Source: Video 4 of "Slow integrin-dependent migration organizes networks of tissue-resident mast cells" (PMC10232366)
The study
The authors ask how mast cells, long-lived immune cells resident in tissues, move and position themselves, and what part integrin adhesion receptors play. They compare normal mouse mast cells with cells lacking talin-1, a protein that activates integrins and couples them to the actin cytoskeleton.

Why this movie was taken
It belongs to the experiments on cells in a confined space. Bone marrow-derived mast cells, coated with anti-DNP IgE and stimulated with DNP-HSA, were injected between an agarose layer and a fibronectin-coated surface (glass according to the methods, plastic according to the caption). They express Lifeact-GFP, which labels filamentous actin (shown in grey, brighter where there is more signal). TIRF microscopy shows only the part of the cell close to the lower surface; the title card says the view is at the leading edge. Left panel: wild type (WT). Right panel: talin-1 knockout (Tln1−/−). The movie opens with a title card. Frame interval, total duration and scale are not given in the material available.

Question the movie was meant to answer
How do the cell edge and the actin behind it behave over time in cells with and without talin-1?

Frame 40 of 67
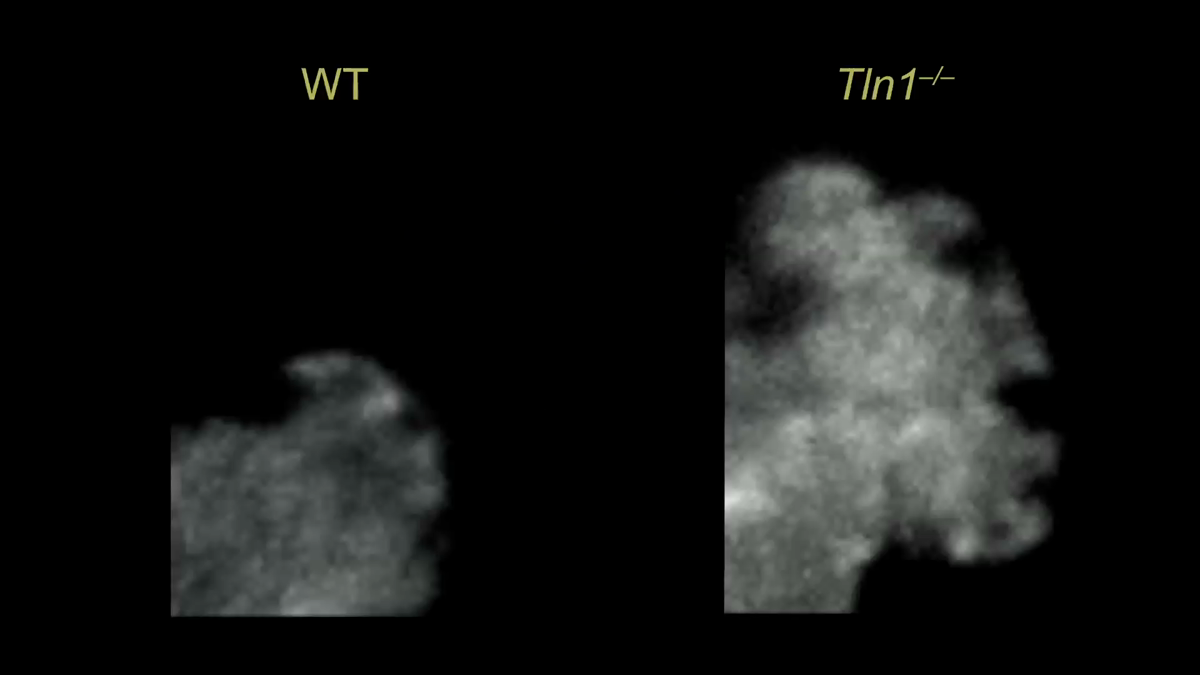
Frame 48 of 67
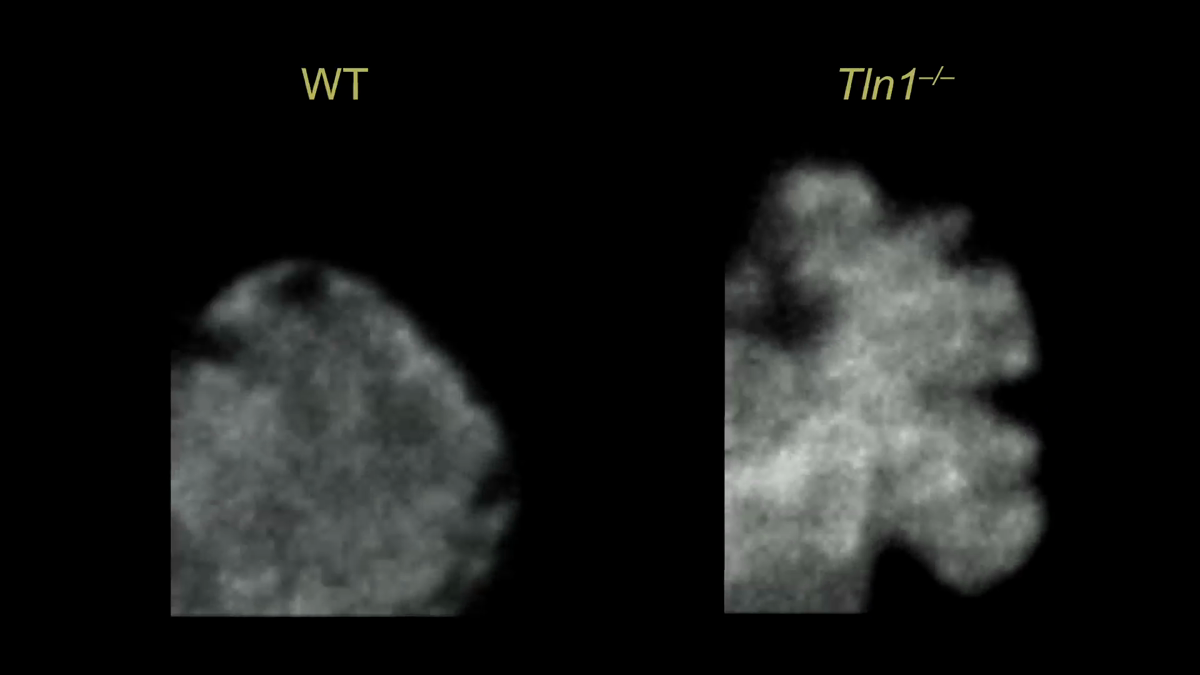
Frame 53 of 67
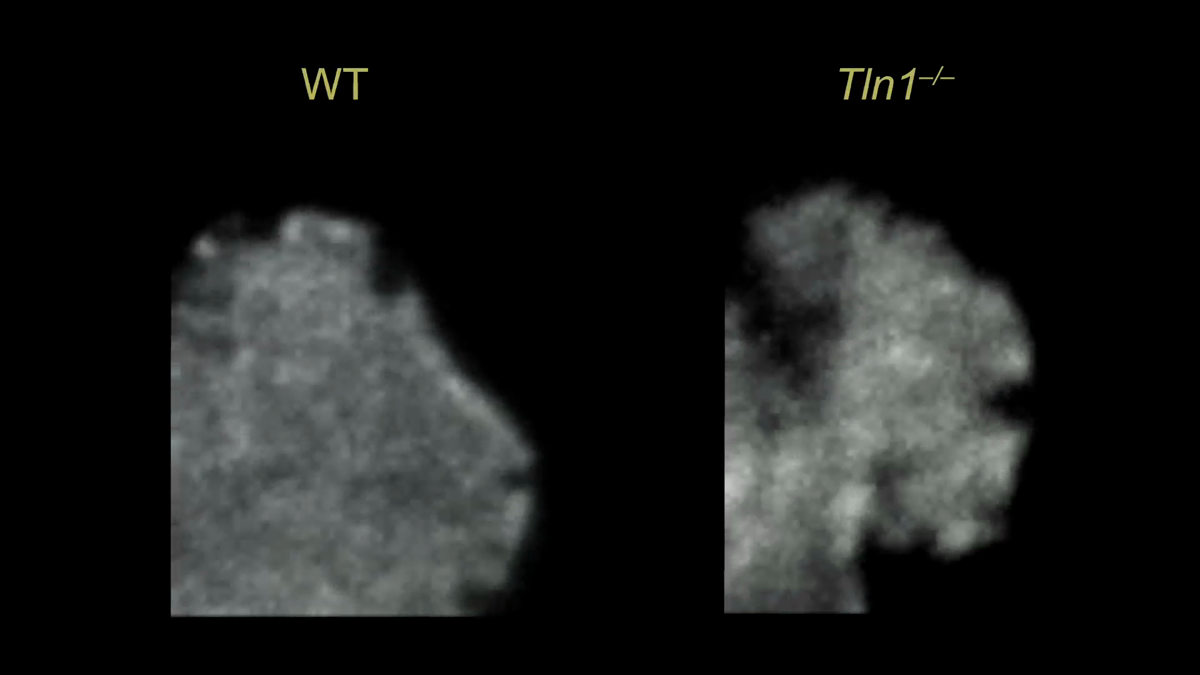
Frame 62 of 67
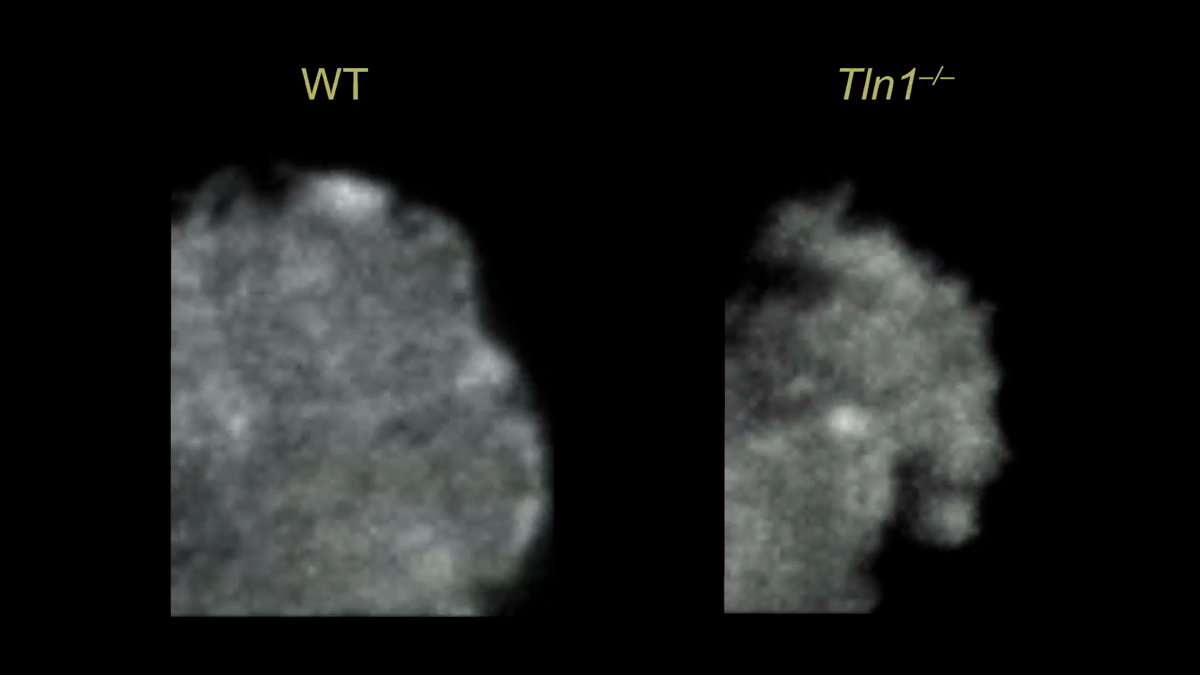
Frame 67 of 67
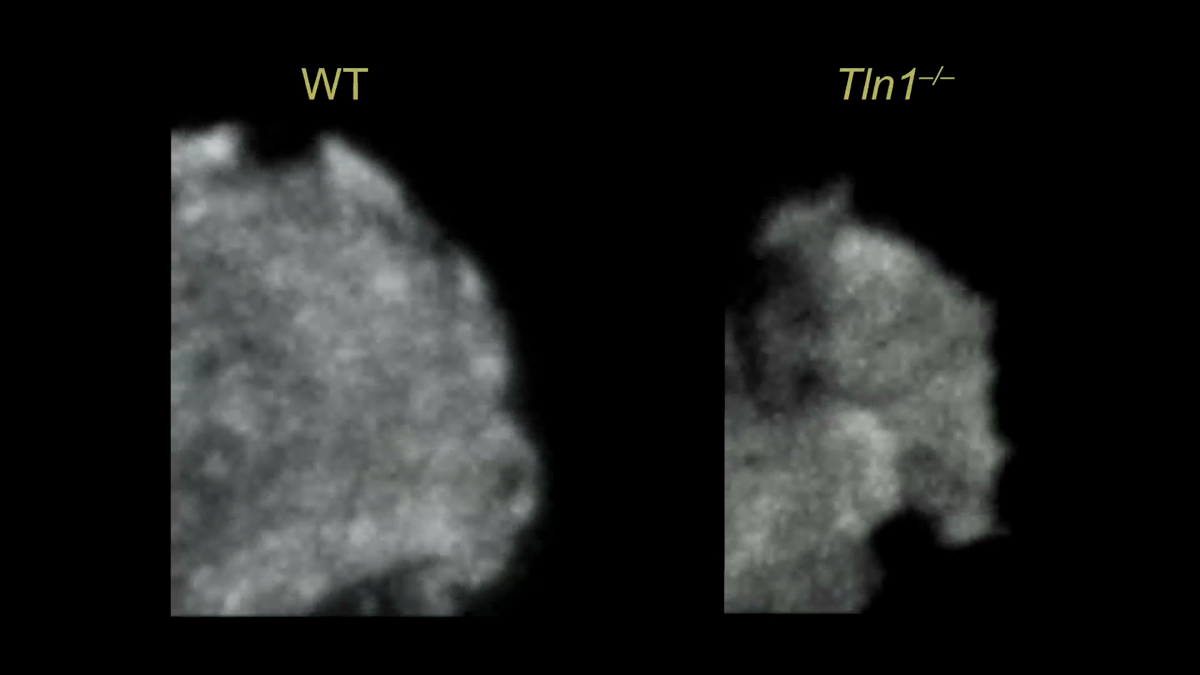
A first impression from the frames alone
A talin-1-null margin becomes pinned at discrete points as withdrawal and rearward flow subside. Seen: in every sampled frame from 59 to 67 the upper-lobe spike and the pointed corner of the outer margin stay in essentially the same place, and the bright tip of the lowest lobe moves only slightly while its neck is dim. Earlier the margin was withdrawing. Over the same frames the notes record slower inward movement of ventral actin, down to about the wild-type rate. Known: without talin, integrins should be poorly activated and poorly coupled to actin. Inference: the knockout may gain point-like, talin-1-independent holds (talin-2, kindlin, other receptors, membrane tethers or friction under agarose) that stop retraction and perhaps slow the network. The notes mention only the spike; several points holding together is a wider pattern. Pinning could also be a consequence of slower flow.

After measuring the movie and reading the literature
Talin-less cell edge stalls; pinning not shown
In the one mast cell without talin-1 that is shown, the shrinking edge nearly stops along its whole length near the end of the clip; a small spike does stay in place, but still stretches beside retracting ones are common throughout the clip, so nothing marks the spike as a special holding point.

Three tests came out against the finding or cannot be run. First, still edge stretches beside retracting ones are not special to the named points: they occur in 17 of 24 five-frame windows of this cell. Second, actin near the points is not slower than elsewhere while they form. Third, whether the points are adhesions cannot be tested: the movie has no adhesion marker, shows one null cell, and none of the four other movies opened shows this edge.

What is seen: of the three named points, one, the upper spike, stays within a few pixels from frame 57 to 67, and is the longest-lived tip in either cell. The corner still moved inward until about frame 61, and lies between margin that retracts above and advances below. The lowest-lobe tip is not held; it moves outward by some 25 px.

The margin as a whole is nearly still in frames 61-67, with a median net change of about 2 px. Unmarked stretches are almost as steady as the spike and corner. This follows net retraction of 12-22 px per nine frames in the middle of the clip, but frames 40-48 were almost as quiet as the end. Around the spike in frames 57-61 one side lost 8-21 px while the other side did not move, so it is the end of a retracting stretch rather than an isolated peg.

Inward actin motion is lower late in most of my measures. One method shows no clear drop, others a drop of about a third to all of it, and intervals for the null and wild-type cells overlap late. 'Down to the wild-type rate' is therefore neither established nor excluded.

The paper plots one flow value per cell for four null cells and shows no kymograph or edge trace. It says these cells do not bind matrix and have little talin-2; a faint talin band remains in its blots. The nearest paper I opened shows talin-null fibroblast lamellipodia with kindlin and paxillin dots that soon collapse; another shows nascent adhesions braking lamellipodial flow in normal cells.

Conclusion: in this one cell retraction ran out, which is ordinary edge behaviour; the cause is untested. A talin-1-independent hold at the spike is not excluded, but nothing here favours it beyond the spike's long life. The full-rate TIRF series of the four null cells, with an adhesion reporter, would decide.

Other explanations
1) Talin-1-independent hold at the spike (residual talin, kindlin/paxillin-bound integrin, other receptor, friction). For: its long life and low range; surface integrins normal and a faint pan-talin band remains in null BMMC; talin-null fibroblasts form kindlin/paxillin edge dots. Against: 1 of 3 points; one-sided; still segments common earlier; paper says these cells do not bind ECM. The needed tests (adhesion reporter, integrin block, non-adhesive coating, more cells) cannot be run here. About 0.15.
2) Pinned points slow the network. Tests available came out against or empty: vectors within 60 px were faster, not slower, in 57-60 (5.7 against 0.4 px/frame beyond 100 px; 43 vectors) and only slightly lower in 61-66 (1.55 against 2.07; 63 vectors); patch-PIV flow was lowest at 58-61, partly before the corner stopped, and recovered while points stayed. About 0.04.
3) TIRF geometry: the dim spike is membrane left within the evanescent field while the cell lifts. For: dim spike and lobe neck; footprint falls 112k to 87k px. Not testable without interference reflection. About 0.1.
4) Display artefact: every consecutive KO frame differs by 3.7-6.4 grey levels. About 0.01.

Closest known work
Nearest opened: PMC4749545 (passages): Mn2+-treated talin-null fibroblasts form lamellipodia on fibronectin with dot-like β1/kindlin-2/paxillin at the edge, then detach and collapse; finger-like protrusions of other cells stay motile through poor anchorage. Same: talin loss, unstable edge, possible talin-independent contacts. Different: fibroblasts, Mn2+, adhesion markers, collapse not arrest. PMC2535565 (passages): nascent adhesions locally block lamellipodial flow in normal spreading cells, and edge extension is described as cyclic with temporary retraction; talin present, adhesions imaged. PMC10232366 (source, passages): same cells, flow and motility only. PMC4167701 and PMC5778112: abstract openings only. Left as new: only a description of one spike in one talin-1-null mast cell, without cause.

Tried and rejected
My first draft called 57-61 selective holding at the spike; the added baseline shows such holding in 17 of 24 windows and on one side only of the spike, so that claim is withdrawn. Repeated frames: rejected. Edge halo bias: un-normalised ensemble gave apparent outward motion in WT, so repeated with mask-normalised filtering. Its 'injected shift' check only relabels the axis and validates nothing. Slower flow near the points: not seen. Kymographs: edge arrest visible, no readable speckle streaks. WT as control for stillness: unsuitable, since it protrudes.

